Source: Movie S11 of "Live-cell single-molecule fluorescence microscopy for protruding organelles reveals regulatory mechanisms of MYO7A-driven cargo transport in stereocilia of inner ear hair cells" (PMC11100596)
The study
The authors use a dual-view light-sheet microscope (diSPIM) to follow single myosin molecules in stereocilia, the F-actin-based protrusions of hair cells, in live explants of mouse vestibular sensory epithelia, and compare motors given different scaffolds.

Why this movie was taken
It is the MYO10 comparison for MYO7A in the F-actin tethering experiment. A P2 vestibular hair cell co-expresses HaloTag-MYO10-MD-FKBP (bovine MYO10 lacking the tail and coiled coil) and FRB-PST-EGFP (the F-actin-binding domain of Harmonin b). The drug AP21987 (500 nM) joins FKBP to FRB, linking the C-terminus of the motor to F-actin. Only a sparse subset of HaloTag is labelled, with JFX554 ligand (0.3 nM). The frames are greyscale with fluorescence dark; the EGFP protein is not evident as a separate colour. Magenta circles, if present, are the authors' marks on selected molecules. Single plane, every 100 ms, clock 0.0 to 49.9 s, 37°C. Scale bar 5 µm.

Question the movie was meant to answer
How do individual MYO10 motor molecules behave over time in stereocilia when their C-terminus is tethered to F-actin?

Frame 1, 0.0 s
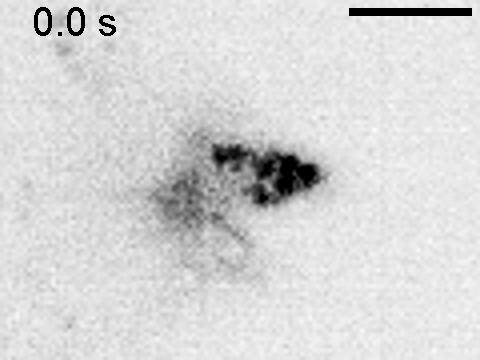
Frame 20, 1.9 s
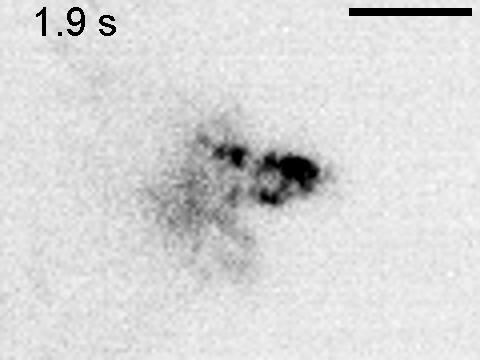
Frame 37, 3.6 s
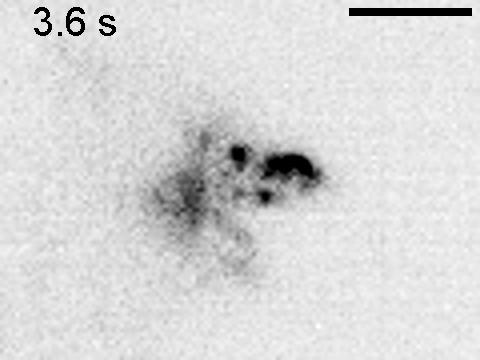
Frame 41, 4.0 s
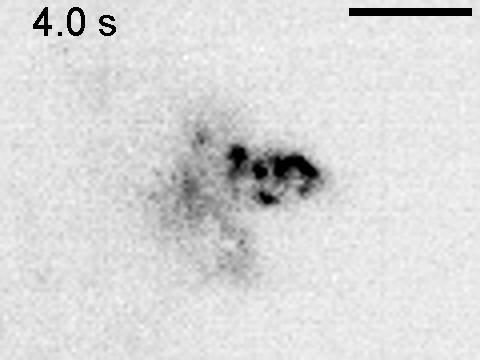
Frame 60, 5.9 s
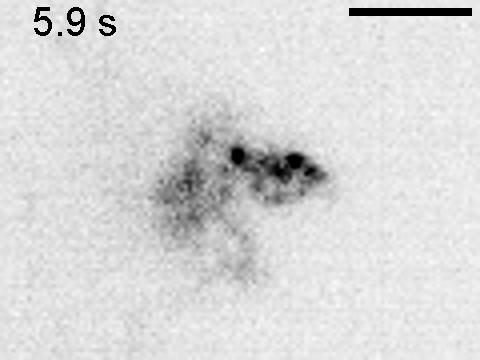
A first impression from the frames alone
The cell apparently matches the membrane-anchoring pair, so the tether's identity needs checking. The earlier notes record matching bundle, apex and side process between this file and the drug-free MYO10 movie of the membrane-anchoring pair. That would affect the central comparison, because membrane anchoring allows two-dimensional diffusion whereas an F-actin tether adds a track-binding site. No scaffold signal here decides between them. A shared control or mislabelled pairing are alternatives, and this match comes from the notes rather than the present sheets.

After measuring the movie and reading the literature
The movie file carries the wrong caption
The movie labelled as myosin-10 tethered to actin is very probably the paper's membrane-anchored myosin-10 movie, filmed in the same cell as the drug-free control, because the deposited files are numbered out of step with the captions.

The first reader suspected that this hair cell, captioned as MYO10 tethered to F-actin, was the cell of the drug-free MYO10 membrane-anchoring control. That observation is right. The cell has a rightward bundle, a diffuse apex and a lacy process below it. It matches 1 of 7 other movies, media-10.avi, at 0.88 overall and 0.84 for the fine texture of the process; the other six reach at most 0.74 and 0.50 (overlay). No frames are shared (maximum cross-file correlation 0.55), so this is one cell recorded twice.

What cannot be tested should come first. There is no EGFP channel or metadata, so the scaffold is identified only through the figures, by eye. The small time-lapse panels of Fig. 4e(+), labelled 27.8 to 29.5 s, do not match main frames at those times, which carry no circles. A spot-pattern search did not locate them, but its positive control ranked the known frame only 6 of 196, so it decides nothing. Those panels may come from another recording or be mislabelled; Fig. 5d repeats Fig. 4d's time labels despite a 1-s interval.

The explanation is ordinary. Fig. 4e shows membrane-anchored MYO10 before and after the dimerizer. Its 'before' image is media-10, circled at 3 of 3 figure times. Its 'after' image looks identical to the first frame of the movie examined here, down to the faint dots at upper left. The F-actin-tethered MYO10 cell of Fig. 5e, with a saturated body and bundle pointing up-right, is media-2.avi, also circled at 3 of 3 figure times. All seven other files fit one rotation of the numbering. The main file, inferred to be media-11, is therefore Movie S9. Alphabetical sorting of filenames would produce this order; where that happened is not known.

The interpretation is half right. The tether identity attached to this file is very probably wrong, and statements about F-actin tethering drawn from it should be withdrawn or moved to membrane anchoring. The paper's central comparison is not implicated, because its MYO10 F-actin figure comes from the other cell. A shared control is implausible, since the two experiments use differently tagged motors and different scaffolds.

The speeds of two or three circled tracks per movie do not help: media-10 tracks came out below the published drug-free value. This is a useful data-handling correction, not biology.

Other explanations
(a) The paper shows a membrane-anchored cell as its F-actin-tethered result: about 0.01. Fig. 5e is a different cell whose own movie, media-2, has circles at 3 of 3 figure times.
(b) Main is truly PST-tethered and Fig. 4e(+) printed the wrong cell image: about 0.03. For: the Fig. 4e(+) time panels were not located in main. Against: the same cell is the drug-free membrane-pair control, and the F-actin pair uses a differently tagged motor, so one cell cannot honestly be both.
(c) Two look-alike cells: under 0.01; process texture 0.84 against at most 0.50 in six unrelated movies.
(d) Duplicated or spliced frames: not supported, maximum cross-file frame correlation 0.55.

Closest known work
Nearest: PMC11100596 (opened): Fig. 4e prints this movie's first frame as membrane-anchored MYO10-MD after drug. What is left as new is only that the caption attached to this file is the wrong one; there is no new biology. PMC12402077 (opened by keyword): 2025 peer-reviewed version with the same two MYO10-MD tether experiments (the harmonin fragment renamed DFCR); its movies were not viewed. PMC11142366 (opened by keyword): Research Square preprint, same text and S8/S9/S11 assignments. PMC5077179 and PMC5346999 (search results only): MYO10 movement in filopodia, background.

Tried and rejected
Blurred whole-field and apex+process registration separated cells poorly; replaced by process and high-pass matching. The 12.8 process match for media-2 was a zero-variance artefact. Camera fixed-pattern correlation was low throughout (0.12 with media-10, -0.06 to 0.05 otherwise), uninformative. Spot-pattern search for the Fig. 4e(+) panels: best 0.40 near frame 58 in main, 0.34 in media-10, and the labelled time ranks 263 of 483; the positive control ranked only 6 of 196, so this search decides nothing (a first attempt, a check, returned no output). Speeds along x of 2-3 circled tracks per movie, main 0.50-0.73, media-2 0.41-1.12, media-10 0.74-1.30 um/s: main fits the published 0.72 after anchoring, but media-10 is below the published 2.01 before treatment, so these few x-only endpoint speeds do not identify conditions and are not used.

